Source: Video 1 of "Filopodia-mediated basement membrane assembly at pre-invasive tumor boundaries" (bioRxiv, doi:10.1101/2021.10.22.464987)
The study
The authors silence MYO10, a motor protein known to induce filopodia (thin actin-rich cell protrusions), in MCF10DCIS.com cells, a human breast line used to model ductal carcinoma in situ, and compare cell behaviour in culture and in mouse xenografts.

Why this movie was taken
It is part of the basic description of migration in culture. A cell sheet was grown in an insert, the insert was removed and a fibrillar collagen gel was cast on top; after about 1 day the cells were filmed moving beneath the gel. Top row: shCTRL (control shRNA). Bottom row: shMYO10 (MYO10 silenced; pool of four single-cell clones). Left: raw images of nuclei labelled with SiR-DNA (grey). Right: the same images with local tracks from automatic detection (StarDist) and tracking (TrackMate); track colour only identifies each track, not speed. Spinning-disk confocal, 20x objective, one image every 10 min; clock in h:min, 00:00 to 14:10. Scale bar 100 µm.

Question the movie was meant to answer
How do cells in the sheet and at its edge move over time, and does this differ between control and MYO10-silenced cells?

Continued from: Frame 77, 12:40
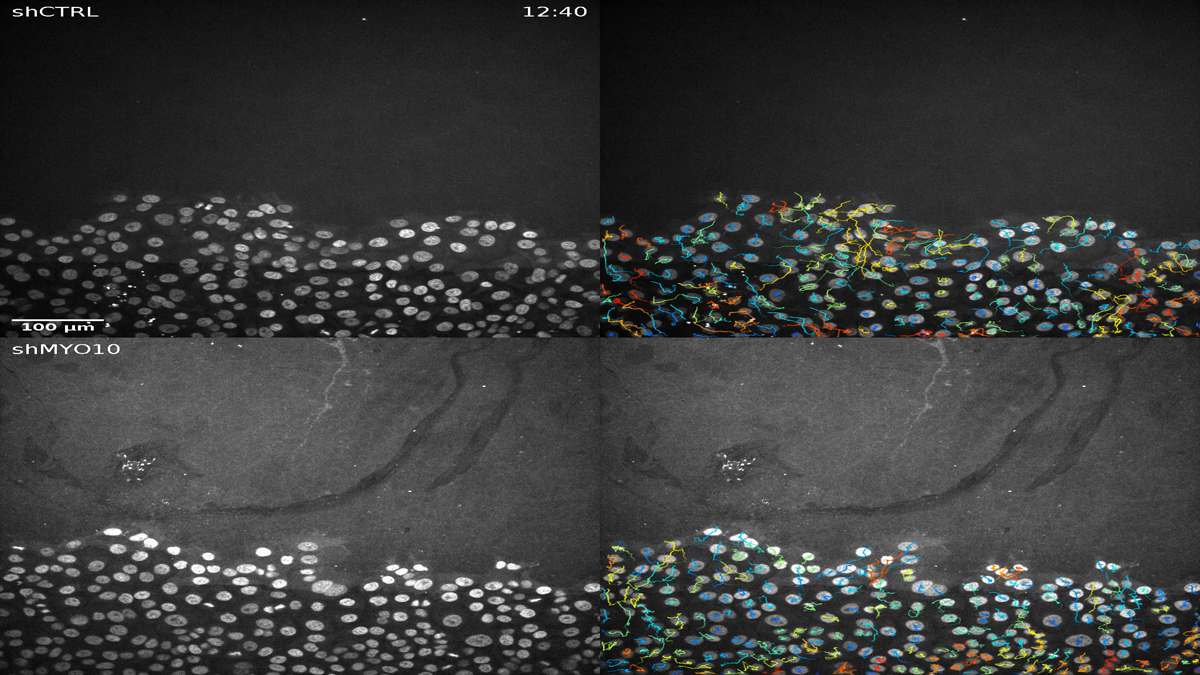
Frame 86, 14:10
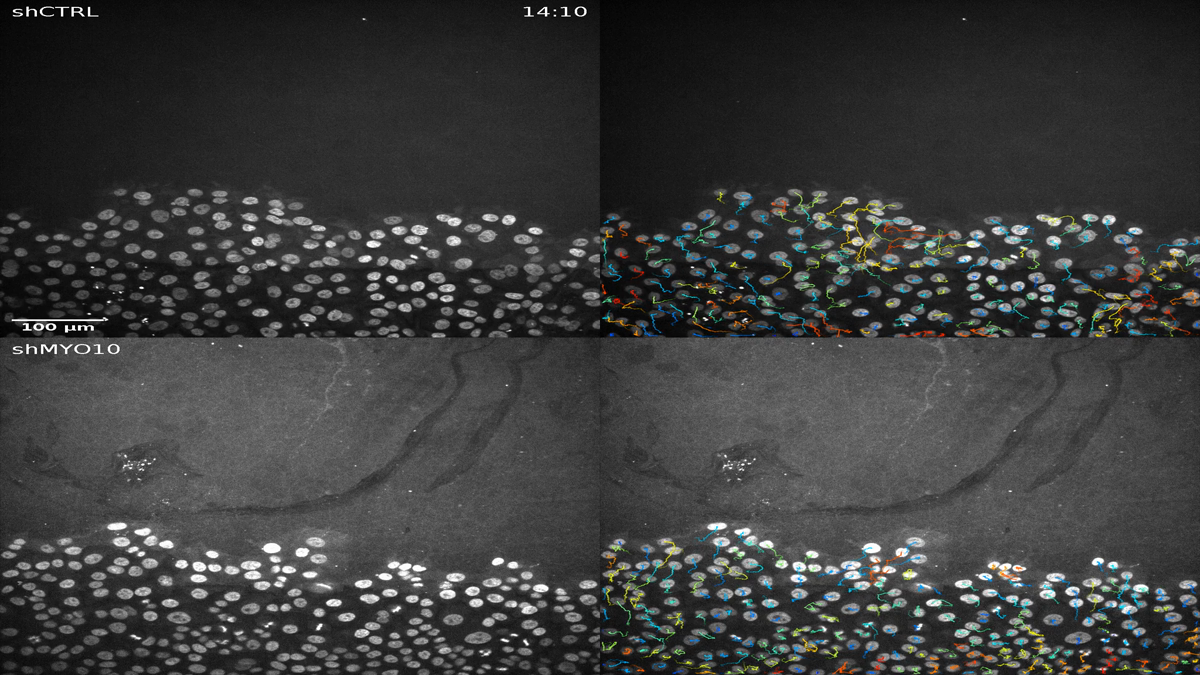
The cells of both sheets end the movie as they spent most of it, creeping outward as attached groups while dividing. Just behind the silenced margin, two very large nuclei that have stayed pressed or close together since the start turn coarsely speckled in the same frame, 13:10, and their chromosomes gather into one broad plate by about 13:30. Such synchrony and a shared plate indicate a binucleate, probably polyploid, cell. The plate is still undivided at 14:10, at least 40 min later, longer than neighbouring cells needed; the extra chromosomes may take longer to align. In the control sheet, a nucleus speckled at 13:10 forms a plate by 13:30 and has separated by 14:00, and another silenced cell near the front splits at 13:30.

The broad-fan cell and its bright neighbour both move about 12 µm, as much outward as along the margin, and the foremost silenced nucleus gains about 11 µm. Control bulge nuclei gain mostly 5–12 µm and one about 23 µm. Such shared, modest steps fit traction shared through junctions and limited by crowding.

No cell has broken away in 14 hours, so MYO10 silencing does not visibly abolish edge advance or cohesion. Control cells nevertheless move farther within their sheet, here about 11 µm against 7 µm. With one field each, unequal crowding and unequal substrates, assigning this to MYO10 would need pooled tracks that exclude debris and mitotic displacements.

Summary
MCF10DCIS.com cells advance beneath collagen as attached sheets: edge cells pull on matrix while junctions and crowding probably restrain them. The first hours bring little gain (01:50), then fronts become uneven as local groups move ahead (03:40). By 14:10 both fronts lie on average about 75 µm, four to five nuclear diameters, beyond their 00:00 positions (local range about 40–110 µm), or roughly 5 µm per hour. Progress comes in steps: both edges slow to about 2 µm per hour by 11:00 and recover by 12:40. No cell breaks away, consistent with retained junctions, but neighbours do exchange: control cells slide along the margin, and one silenced cell moves about 30 µm into the front row (12:40).

Cells also divide in both sheets, including at the edges (from 00:20 in control, about 05:20 in the silenced sheet, with a silenced burst around 10:50). One paired silenced group becomes a tight daughter cluster. At least one control cell probably dies around 02:10–03:00. Nuclei in view increase by about 40% in each sheet through division and entry from behind, so front position reflects more than migration.

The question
The movie shows slow, cohesive advance in both conditions, and the two fronts gain nearly equal distances (about 76 µm control, 73 µm silenced), so MYO10 silencing does not abolish advance. Individual cells do differ. Over two hours the median control nucleus is displaced by about 12.5 µm and the median silenced nucleus by 8.6 µm, and control cells move farther in every interval compared. The difference holds at the edge and deeper, and between cells with similar local crowding, whereas the share of movement directed into the gap is the same, a little over half. This points to reduced motility rather than lost direction after silencing. With one field each, a silenced sheet that starts about a fifth denser, and unequal substrates, the movie supports that reading but cannot establish it.

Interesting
1. Control cells move about 40% farther, yet the fronts advance equally (00:00–14:10). Faster cells mix more: initially adjacent control nuclei, about 27 µm apart, are about 38 µm apart after seven hours, against about 33 µm for silenced ones. Perhaps sheet expansion, driven partly by division and crowding, sets front position, while MYO10-dependent probing mainly lets cells rearrange. The measurement is clear for these two fields; the cause is a guess. Test: repeat at matched density with division blocked, and with MYO10 re-expression.

2. A silenced binucleate cell behind the margin brings both nuclei into mitosis together and holds one plate undivided for at least 40 min (13:10–14:10). Such cells often carry extra centrosomes. In other work MYO10 helps cluster extra spindle poles through adhesion at retraction fibres [PMC12121739], and perturbing it delays anaphase in epithelia [PMC5839792]. The shared mitosis is clear; a role for MYO10 loss is speculative from one cell. Test: film tubulin and centrosomes in binucleate cells of both lines.

3. Edge divisions are not oriented one way. Silenced spindles point toward the gap (05:20, 11:10) or lie along the margin (06:50, 10:50), and daughters stay attached either way. Cell shape or local tension may decide; MYO10 acts on epithelial spindle dynamics in other work [PMC5839792], but no effect can be read here. Test: measure spindle angles at many edges with and without MYO10.

